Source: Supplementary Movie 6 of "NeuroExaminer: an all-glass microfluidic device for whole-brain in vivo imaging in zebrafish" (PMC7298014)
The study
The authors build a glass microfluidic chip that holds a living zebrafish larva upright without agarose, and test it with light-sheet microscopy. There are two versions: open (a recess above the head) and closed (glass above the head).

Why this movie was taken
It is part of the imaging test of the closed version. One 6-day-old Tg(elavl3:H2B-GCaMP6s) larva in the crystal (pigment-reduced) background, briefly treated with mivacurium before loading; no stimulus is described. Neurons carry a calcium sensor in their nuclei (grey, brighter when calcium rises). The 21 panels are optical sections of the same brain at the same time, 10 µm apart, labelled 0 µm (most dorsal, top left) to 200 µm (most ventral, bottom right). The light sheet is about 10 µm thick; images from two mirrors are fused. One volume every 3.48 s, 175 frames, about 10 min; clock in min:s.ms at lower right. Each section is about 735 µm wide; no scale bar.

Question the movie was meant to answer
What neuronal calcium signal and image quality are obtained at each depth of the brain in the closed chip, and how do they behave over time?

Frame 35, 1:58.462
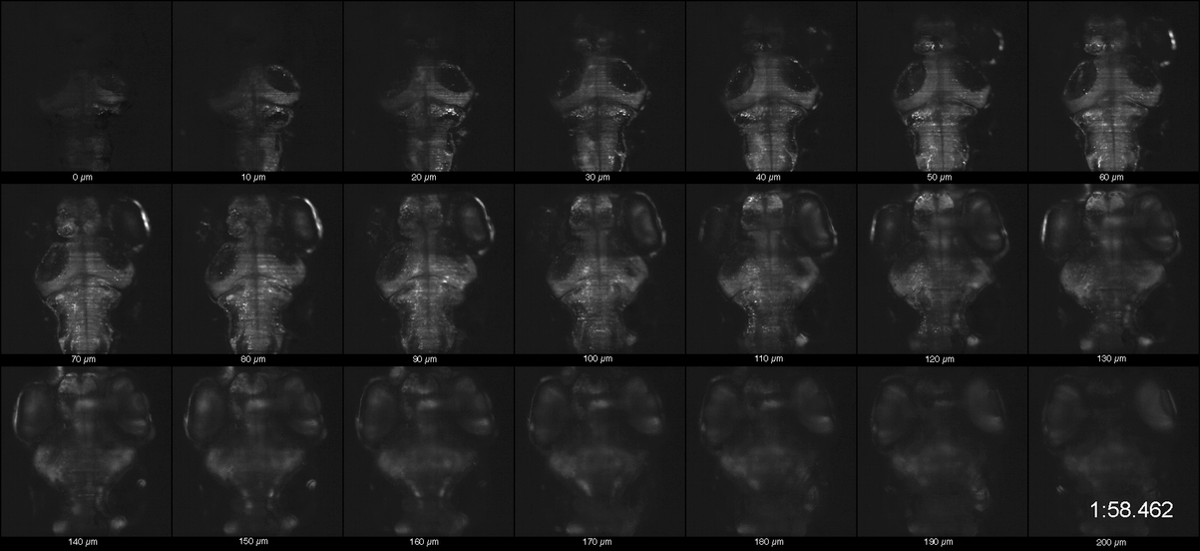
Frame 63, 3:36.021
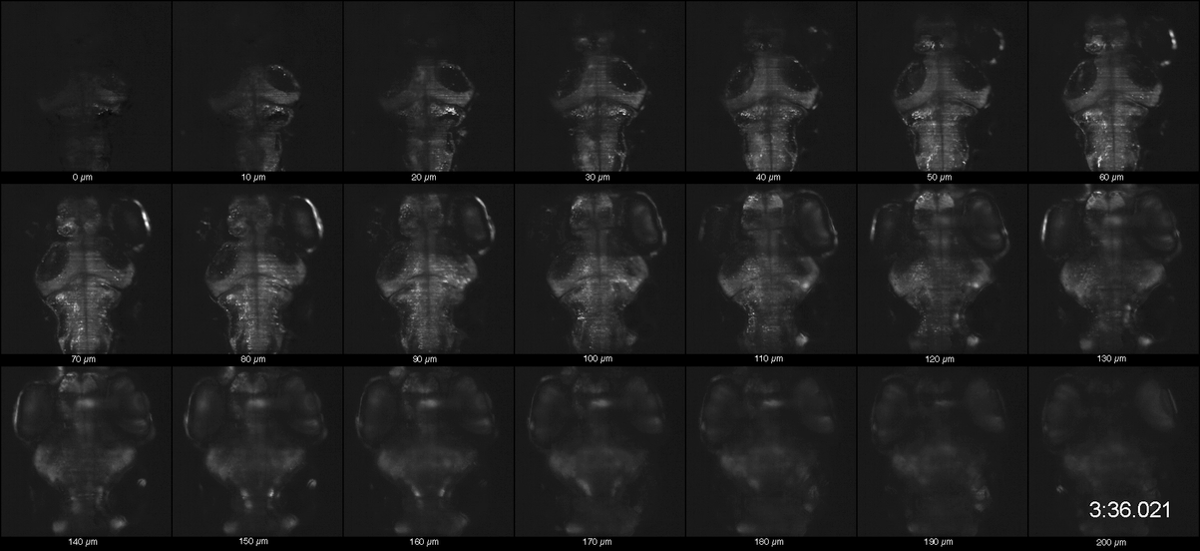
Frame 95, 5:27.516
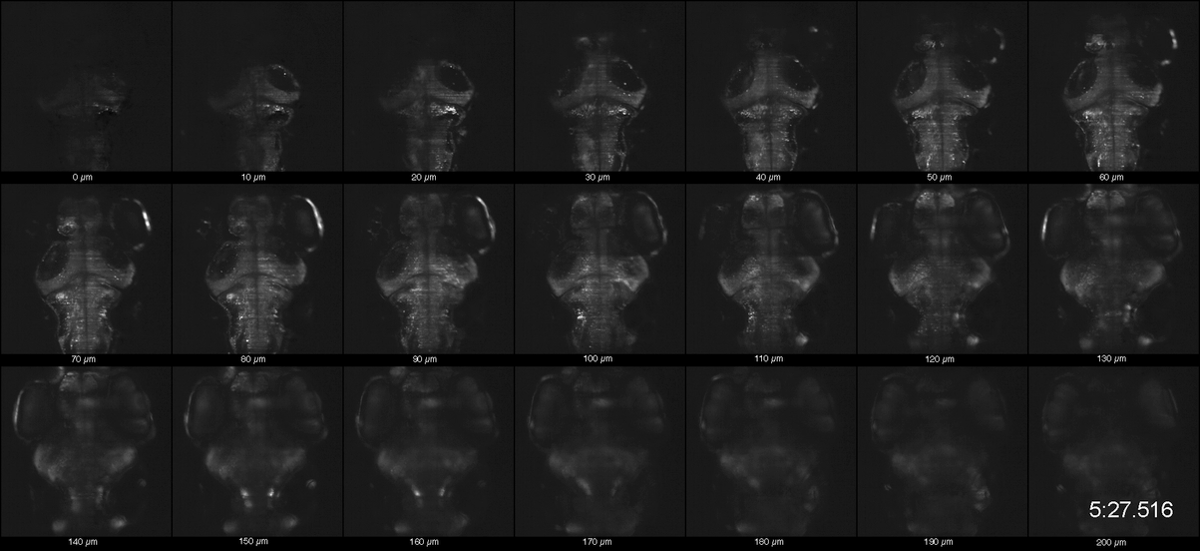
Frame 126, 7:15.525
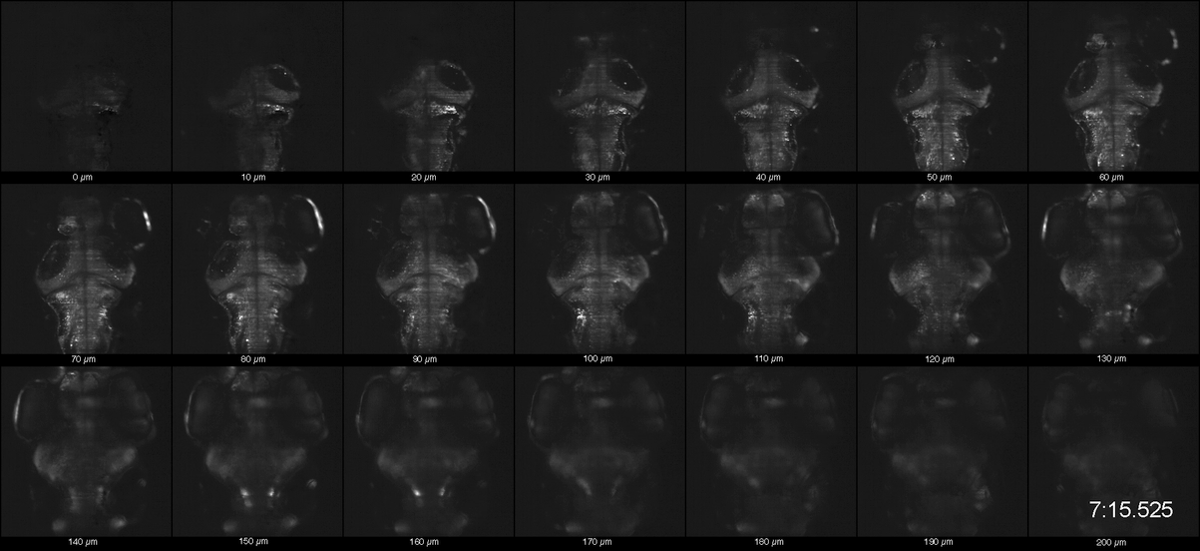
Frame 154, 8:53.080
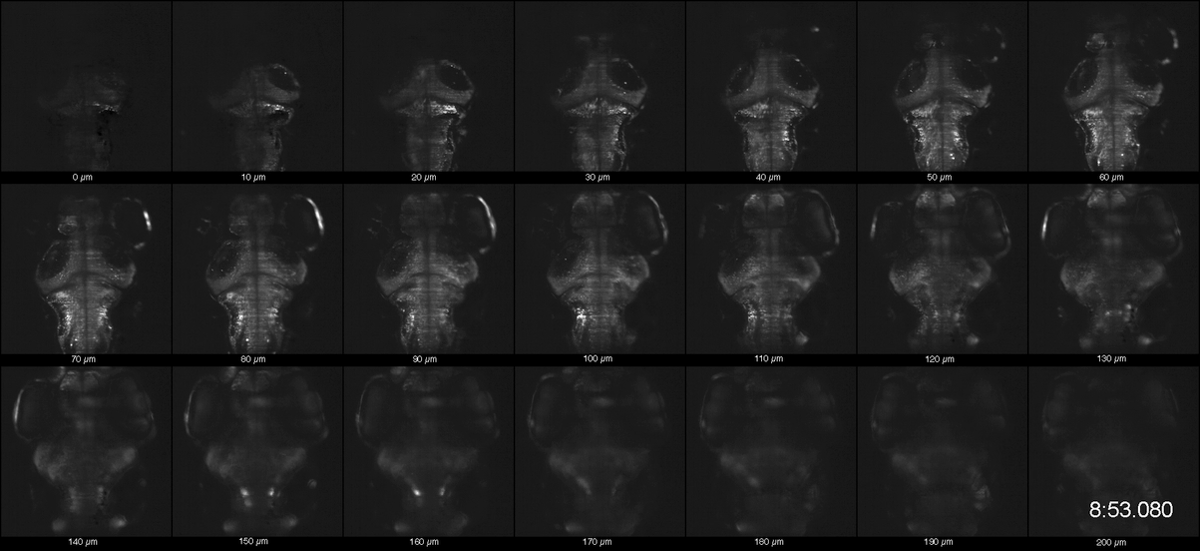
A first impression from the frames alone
Slow calcium rises follow an anatomical sequence instead of starting everywhere at once. Smooth rises begin in the deep pair (about 1:13-2:09), then become clear in the compact group on the lower-lying side (after about 4:00), then in lateral rows on both sides (from about 5:30), and finally spread to the midline, cerebellum and midbrain (after about 9:00). This could be one progressive process that reaches the most sensitive cells first, such as falling oxygen, rising carbon dioxide or light stress with early chemosensitive or respiratory neurons, or several unrelated tonic states. The forebrain keeps sinking, so the process is regional. If it is stress, the deep pair may act as an early warning minutes ahead.

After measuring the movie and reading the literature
Hindbrain side columns slowly brighten in closed chip
In one young zebrafish held in a closed glass chip, calcium rose slowly and stayed high first in a deep pair of hindbrain clusters, then in columns along both sides and then near the midline; the side columns also rose in a second closed-chip recording and not in one open-chip recording, but the order did not repeat and the cause was never measured.

The cause cannot be tested here: no oxygen, heartbeat, recovery or light series exists. And the one check of the order in a second recording came out against it. What remains is a real but narrower finding.

In Movie 6, one larva in the closed chip, hindbrain calcium climbs slowly over ten minutes and stays high. Two small ventral clusters at 150-160 µm rise first (20% of the rise at 1.5 and 2.7 min) and level off. Bilateral lateral cells follow at 3.7-7.5 min and reach three to four times their minimum. The hindbrain midline follows after about 8 min, tectum and midbrain last and weakly, while telencephalon, ventral forebrain and eye only fall. Removing the bursts leaves the order intact, and a voxel map agrees. Drift is small and the background flat. The fish is rolled by about 20 µm, so the 'compact group' and a lateral row probably form one column system. Onsets in midline, cerebellum and midbrain depend on the bleaching correction, and single-cell onsets in the projection show no clear order.

Lateral columns rise strongly in 2 of 2 closed recordings and 0 of 1 open ones: +86/+103%, +62/+72% and +1/+3%. The open fish is an imperfect control, with large z drift and small rises of 13-29% in three right-side regions. The order does not carry over: in Movie 9 the midline starts no later than the columns, the cerebellum starts earlier, and the telencephalon does not fall. The deep pair is below its imaged depth. So what repeats is where the rise is strongest, not the sequence.

A stress state in an unperfused chamber, perhaps failing gas exchange, is my best guess at 45%. Continuous flow was still a future step, and the authors excluded larvae with 'irregular high Ca2+ intensity' as unhealthy. Yet these larvae were kept, and the authors report no damage. Light is a strong rival, since Movie 9 lights each plane about three times more often and rises faster. A motor or arousal change is another: in Movie 6 bursts stop at 3.77 min as rows climb, although in Movie 9 bursts continue.

The paper does not report the rise; its traces and panels end before most of it. The nearest opened paper is the hindbrain-first calcium wave after cardiac arrest. Left as new are slow rises in distinct lateral columns, and a deep pair leading in one fish. Several larvae with flow, oxygen and light varied separately, and heartbeat recorded, would decide it.

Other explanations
1. Light dose or heating (~25%). For: Movie 9 lights each plane ~3x more often (17 ms at 1.1 Hz versus 19.85 ms at 0.29 Hz) and lateral t50 is 4.3-4.5 min versus 7.1-8.8. Total light-on time per second is similar, however (inference). Against: open fish, same stated protocol, no rise; but it is one fish.
2. Motor or arousal change, or mivacurium wearing off (~25%). For: in Movie 6 rows climb mainly after bursts stop; single-time-course explanations fail because the deep pair levels off while rows accelerate. Against: same stated drug in the open fish; in Movie 9 the rise starts while bursts continue. Unrelated tonic states belong here.
3. Spreading depolarisation (<5%): no steep front; rises last minutes (inference).
4. Drift, focus or display artefact (<5%) for the hindbrain rises. Some early-coloured rims on tectum and eyes in the onset map are likely edge artefacts. Movie 9 shows late depth shift (20 µm plane match falls to 0.83), too small to explain two-sided doubling (inference).

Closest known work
PMC5583756 (opened, passages): calcium wave after cardiac arrest in HuC:GCaMP5 larvae, hindbrain then midbrain then telencephalon, 15/26 fish, latency ~1801 s. Same: hindbrain first with later forward spread. Differs: arrest imposed, burst-like wave, reaches telencephalon. Left as new: a slow build-up in distinct bilateral lateral columns (2 closed recordings) and a deep pair first (1 recording), with no arrest imposed.
PMC11790490 (opened, passages): calcium waves after electrical stunning; cites brain-wide waves during warming, which I could not open.
PMC11458748 (opened, passages): tricaine lowers forebrain most, cerebellum possibly rising; different cause.
PMC4429526 (search abstract only): mouse ventral medullary CO2-sensing neurons, a lead only.
Ten searches returned no matching cell-group sequence.

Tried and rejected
Measurements against the reading:
- Movie 9, burst-removed: midline t20 2.7-3.5 min (40 s window), no later than lateral 3.3-4.2; cerebellum 2.2-2.9, earlier. Lateral rises are far larger (+102-265% versus +38-43%), but not first.
- Movie 9 telencephalon does not fall.
- Open fish is not wholly flat: right row 50 µm +29%, right 110 µm +24%, deep right +13% by envelope; it also has z drift up to ~25 µm and bursts again after 8 min.
- In the late-window test the deep right cluster of Movie 6 gains only +13%, because its rise is already mostly over.
- Bleaching correction shifts midline, cerebellum and midbrain onsets strongly.
- Cell-level onsets in the projection: 212 puncta, medians 3.5-5.1 min across distance bins with wide overlap; no clear order, and sorting by onset is circular.
Rejected: drift, focus or bleaching as the source of the rises; compact group and rows as separate steps.

